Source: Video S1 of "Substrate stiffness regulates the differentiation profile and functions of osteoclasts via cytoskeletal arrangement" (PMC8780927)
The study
The authors grow osteoclast precursors on silicone (PDMS) substrates of different stiffness and compare the morphology, fusion and fission, gene expression and resorption function of the resulting cells.

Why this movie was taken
It is the live recording of the stiff condition (PDMS 1:5, Young's modulus about 4.05 MPa); a companion movie shows the soft one (1:45, about 0.1 MPa). The file's caption gives no condition; the main text names Movie S1 as stiff. Mouse (C57BL/6) bone marrow precursor cells were cultured for 7 days with M-CSF and RANKL, which drive osteoclast formation, then filmed for 24 continuous hours. Single greyscale panel, transmitted light (it looks like phase contrast; the paper does not say), with no fluorescent marker described. The frame interval is not stated and no clock is printed. Nothing is labelled except the scale bar, 200 µm.

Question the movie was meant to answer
On this substrate, do the cells join together or split apart during the recording, and how do their size, shape and movement change, if at all?

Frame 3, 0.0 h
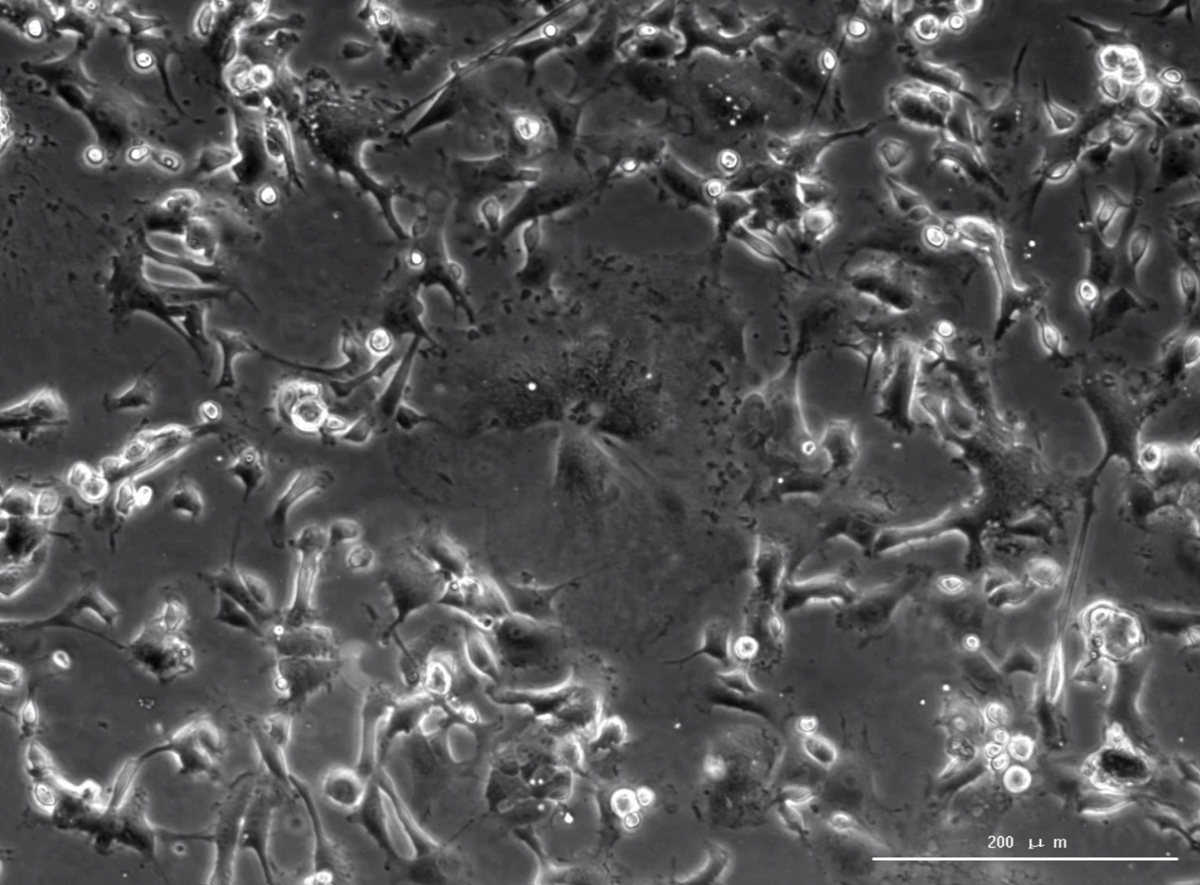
These are mouse marrow cells of the macrophage lineage, a week into becoming osteoclasts. From other work, M-CSF keeps the precursors alive and dividing, while RANKL acts through NFATc1 to switch on fusion genes such as DC-STAMP, so that mononuclear cells merge into multinucleated, bone-resorbing giants. Osteoclasts can also split into smaller cells. They grip their substrate through integrin-rich podosomes, which plausibly let them sense stiffness; the experiment asks how stiff PDMS sets the balance of fusion and fission, and the cells' shape and movement.

The culture is already well into differentiation but very uneven. Near the middle, what is probably one giant osteoclast has spread so thin that its margin almost vanishes, with thicker, granular cytoplasm around its centre; it spans roughly 200 µm or more, though its nuclei cannot be counted. Around it, many small spindle-shaped or branched cells, probably precursors, remain unfused and often touch, a prerequisite for fusion. In the close-up, a broad, granular cell of intermediate size sends out arms, and its neighbour is drawn into a tether over 100 µm long, which could be a migrating cell's trailing tail, a bridge between partners or an incomplete split. Rounded, refractile cells are weakly attached, dividing or dying. One frame cannot distinguish joining from separating.

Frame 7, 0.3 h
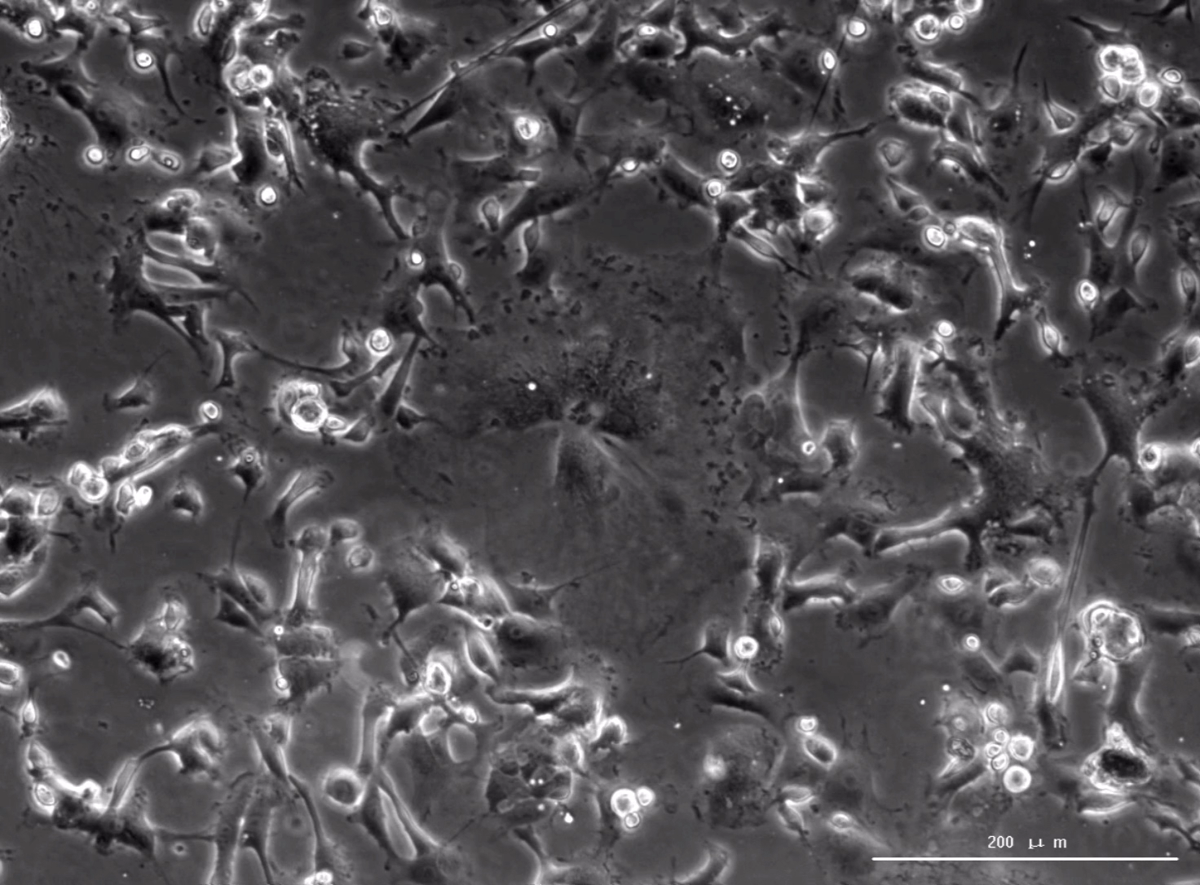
The culture shows no resolvable change: no cells join, separate, divide or detach. The giant osteoclast keeps its outline and granular centre, the long tether stays intact, and even the rounded, loosely attached cells and the fine tips of precursor processes hold their positions.

This probably says little about how active the cells are. In other work, macrophage-lineage cells ruffle and shift their protrusions within minutes, and individual podosomes turn over in a similar time, so about 20 minutes of complete stillness across hundreds of living cells would be surprising. The same recorded moment may simply be repeated here, since the true frame interval is not stated. I would therefore not read this as stiff PDMS immobilising the cells, nor as evidence that the tether is stable. Whether it is a trailing tail, a bridge or an incomplete split remains open.

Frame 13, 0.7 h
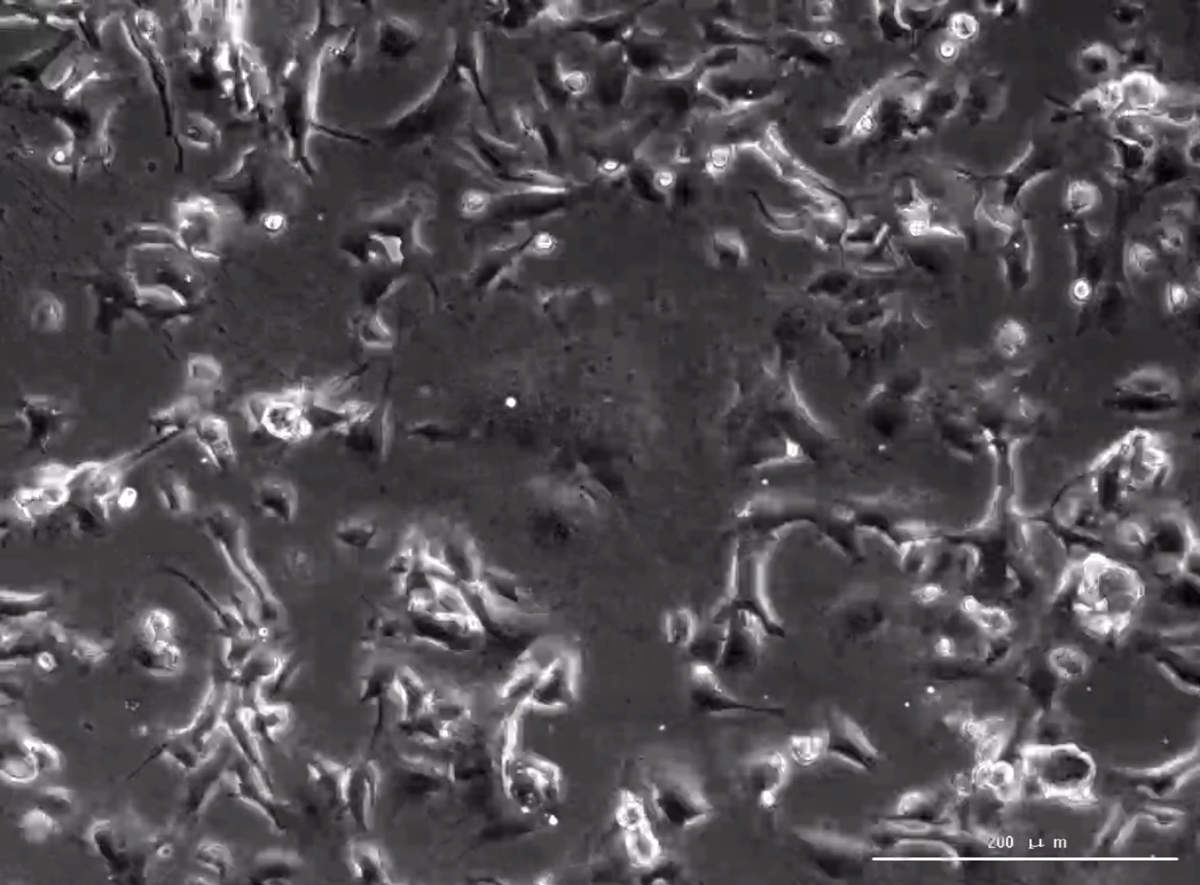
The culture is actively remodelling: its cells extend, retract and regroup while staying attached to the stiff PDMS. The earlier stillness was almost certainly a repeated image, because change arrives in abrupt steps about 20 minutes apart; movements faster than that are lost between them.

The long tether is lost first. A shorter strand and cell body now lie near its former path, so it probably retracted or broke, which argues against a stable bridge but does not show a completed split. The broad granular cell then loses its wide body, narrowing into arched arms and finally a thin, branched form whose side arm reaches over 150 µm. Its concave edges suggest actomyosin tension between adhesion points, with podosomes lost where the margin withdrew. These arms touch neighbours, but contact is not fusion, and thinning could equally precede fission.

The giant osteoclast's radial centre fades, perhaps through spreading or reorganisation, although image softening contributes. Nearby, the vacuolated, rounded cell barely moves. I cannot confirm any fusion or fission.

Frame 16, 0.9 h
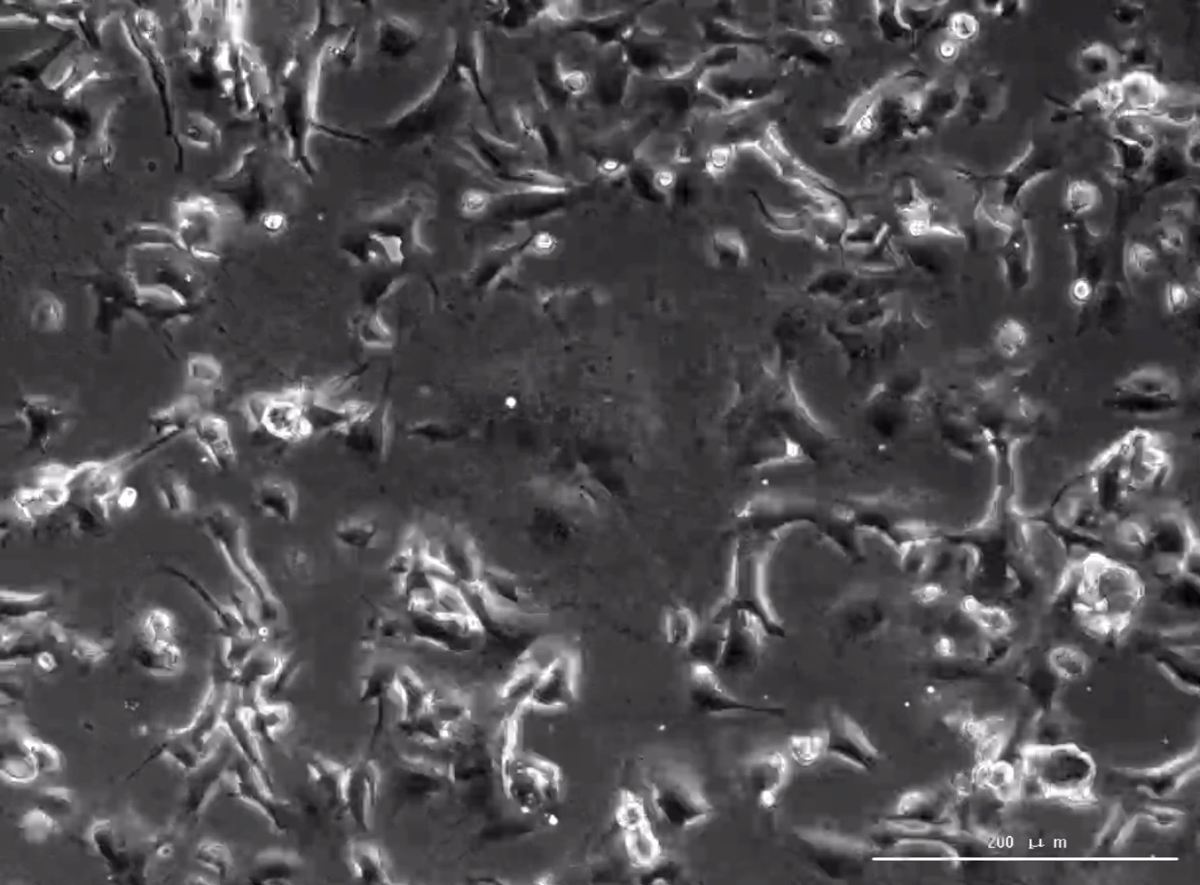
The cells show no resolvable change: none joins, splits, rounds up or detaches. The thin, branched cell keeps its long side arm and its contacts with neighbours, the vacuolated rounded cell keeps its outline, and the giant osteoclast's faint central area is no different.

Even fine process tips and loosely attached round cells hold their places, although many of these cells had just reshaped. A simultaneous pause across the whole culture is biologically unlikely, so this is most probably one recorded moment held again, which strengthens the earlier reading that the movie advances in steps. The stillness therefore says nothing about whether stiff PDMS slows the cells or stabilises their adhesions. It also cannot show whether the arms touching neighbours are lasting contacts that might lead to fusion, or protrusions about to withdraw.

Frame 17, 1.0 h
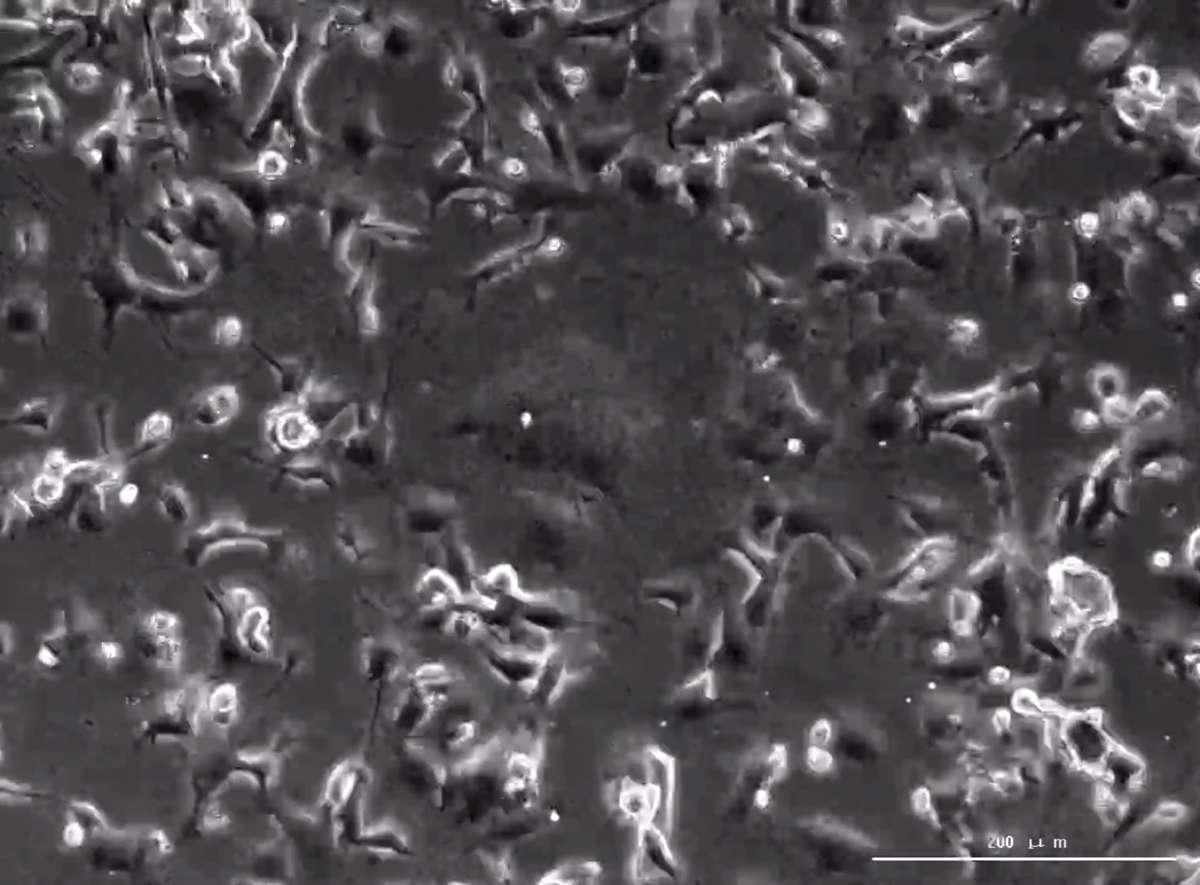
The culture advances another abrupt step, and its clearest change is loss of continuity. The thin, branched cell no longer has its long side arm: a separate spindle-shaped piece and an arched strand lie along the former path, with gaps between. This could be fission, with a fragment pulled free by traction at its own adhesions, but the arm may instead have been several touching cells that parted. Independent survival of the piece, ideally with a nucleus, would favour fission. The upper arm is now a faint, curved strand reaching a branched cell above, consistent with stretching under tension.

The vacuolated cell stays anchored nearby, while the thick-rimmed cell below elongates and appears joined to a small rounded neighbour, by contact or possibly a bridge. At the upper left, a refractile cell and its crescent-shaped neighbour give way to a broader, rounded profile about 90 µm across, a fusion candidate, though spreading or overlap would look alike. The giant osteoclast persists as a thin, granular sheet.

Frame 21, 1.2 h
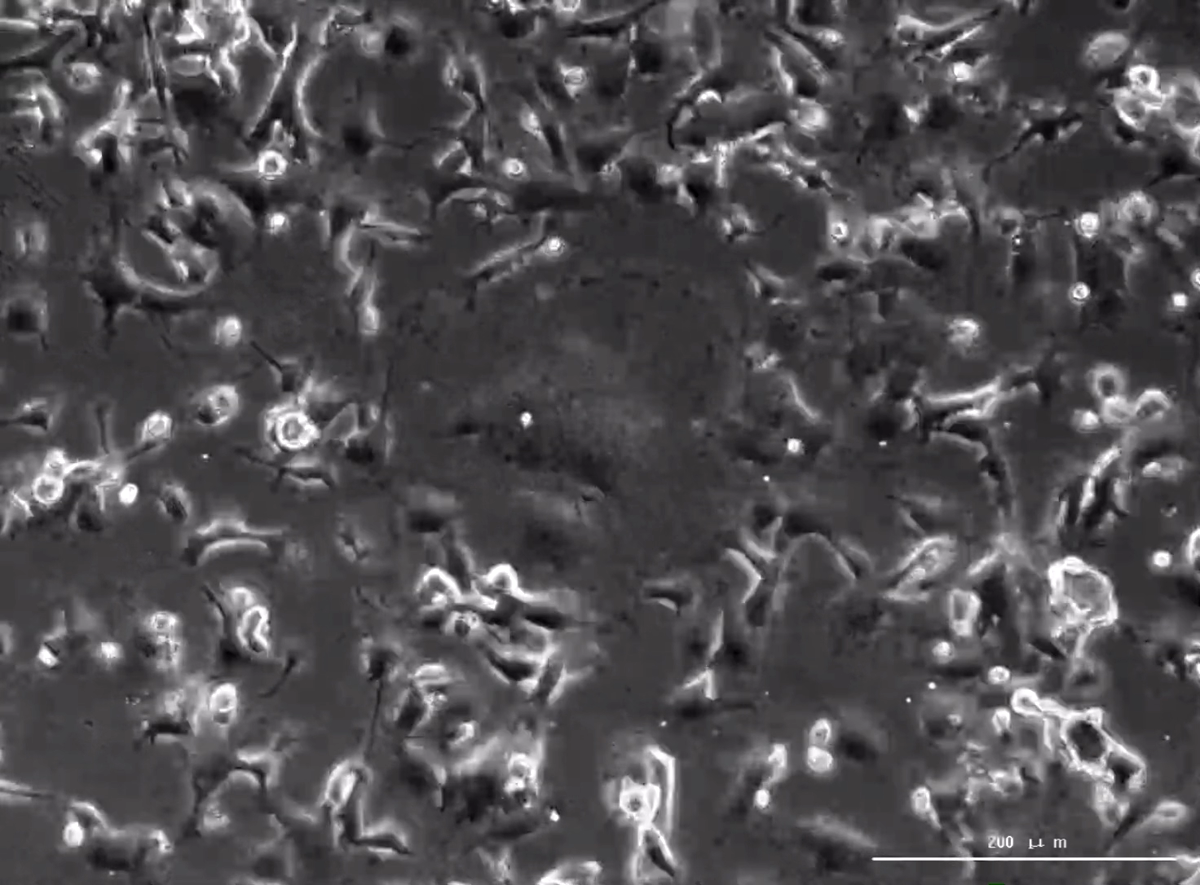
The cells show no resolvable change: none joins, separates, rounds up or detaches. The possible fission fragment stays apart from the arched strand, and the broad, rounded fusion candidate at the upper left keeps its outline. Because even loosely attached round cells hold exactly still, this is most probably another held moment. The persistent gap and the rounded profile therefore add no evidence for lasting fission or fusion, and the stillness does not show that stiff PDMS slows the cells.

The giant osteoclast's fine granularity and parts of its faint, arching upper margin become slightly easier to see, while its neighbours stay fixed. This is probably the compressed image refining rather than the cell spreading or rebuilding its podosomes. It modestly supports the view that one very thin cell, over 200 µm across, occupies this apparently empty area, and that image softening contributed to its earlier fading.

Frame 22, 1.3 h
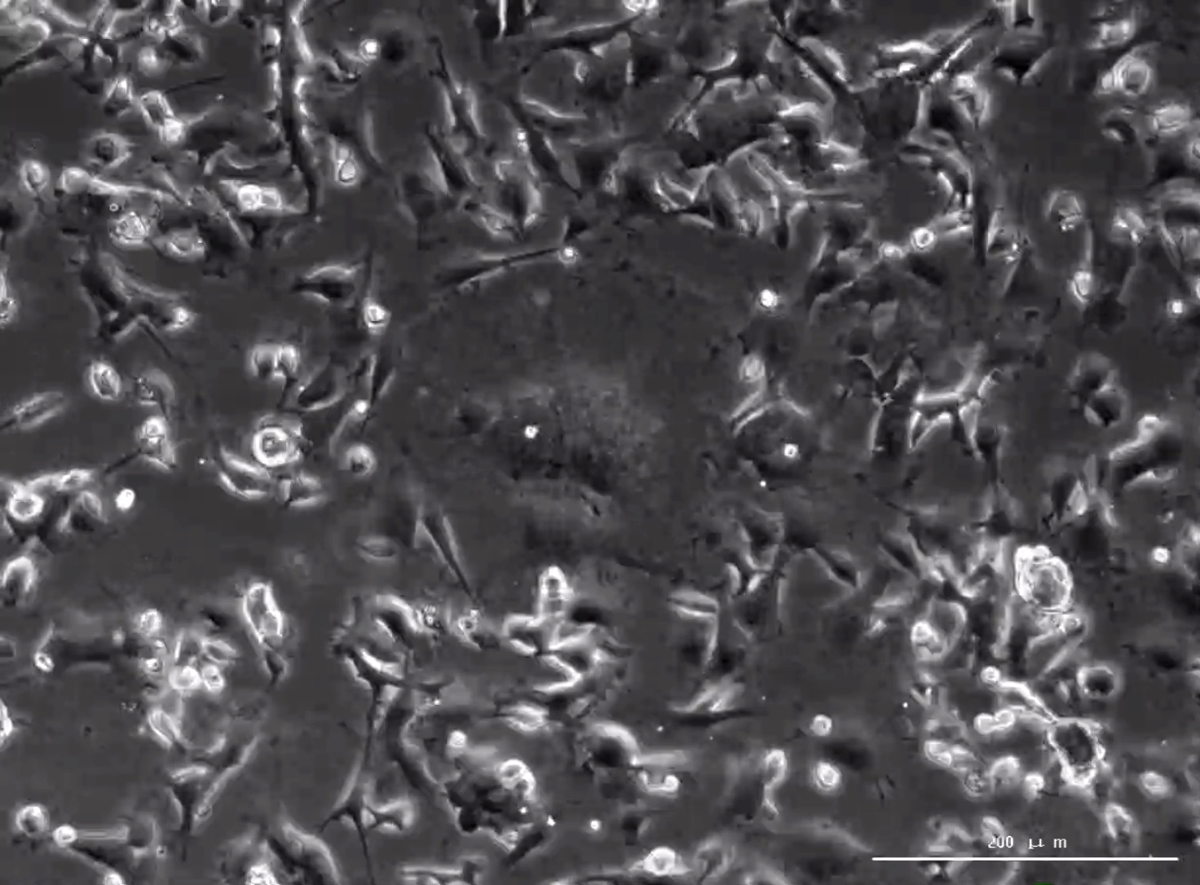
The culture has taken another large step, and its cells are separating and regrouping rather than clearly fusing. The 90 µm rounded fusion candidate at the upper left no longer exists as one body: a flattened, angular cell and several smaller cells occupy its place. It could have split, but such rapid loss suggests that it was more likely overlapping cells or a transient spread, which weakens the fusion reading. Just above, a thin cell or chain now stretches over roughly 140 µm.

On the right, the arched strand has largely withdrawn, and the branched cell there is now a compact body with short arms, its concave edges consistent with tension between adhesions. An elongated cell remains separate nearby, but I cannot trace it confidently to the possible fission fragment. The vacuolated cell shifts only slightly.

The giant osteoclast stays in place, with its granular centre and arching margin clear again, so its earlier fading was probably largely image softening. Its persistence contrasts with its motile small neighbours.

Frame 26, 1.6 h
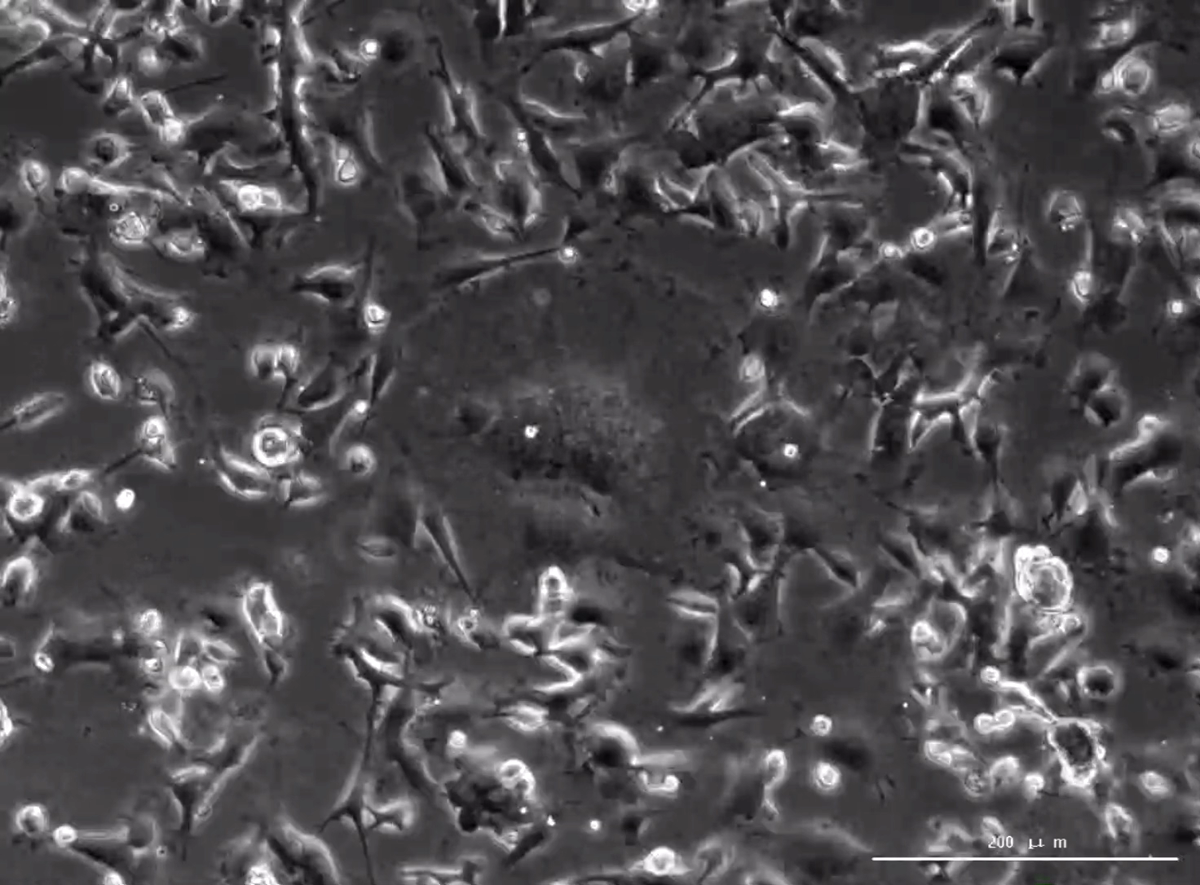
The culture shows no resolvable change: no cells join, separate, round up or detach. The compact branched cell on the right keeps its short arms and concave edges, the vacuolated cell keeps its outline, and the small cells that replaced the rounded fusion candidate at the upper left stay where they were. Loosely attached round cells are equally still, so this is most probably another held moment, not a pause in motility or firmer adhesion to stiff PDMS.

The giant osteoclast's central granularity is slightly crisper while its margin stays put, which again fits the image refining rather than podosomes or cytoplasm reorganising. Its persistence is therefore best judged across the abrupt steps. Over those it has stayed in place while its small neighbours reshaped and changed partners, with no confirmed fusion or fission so far.

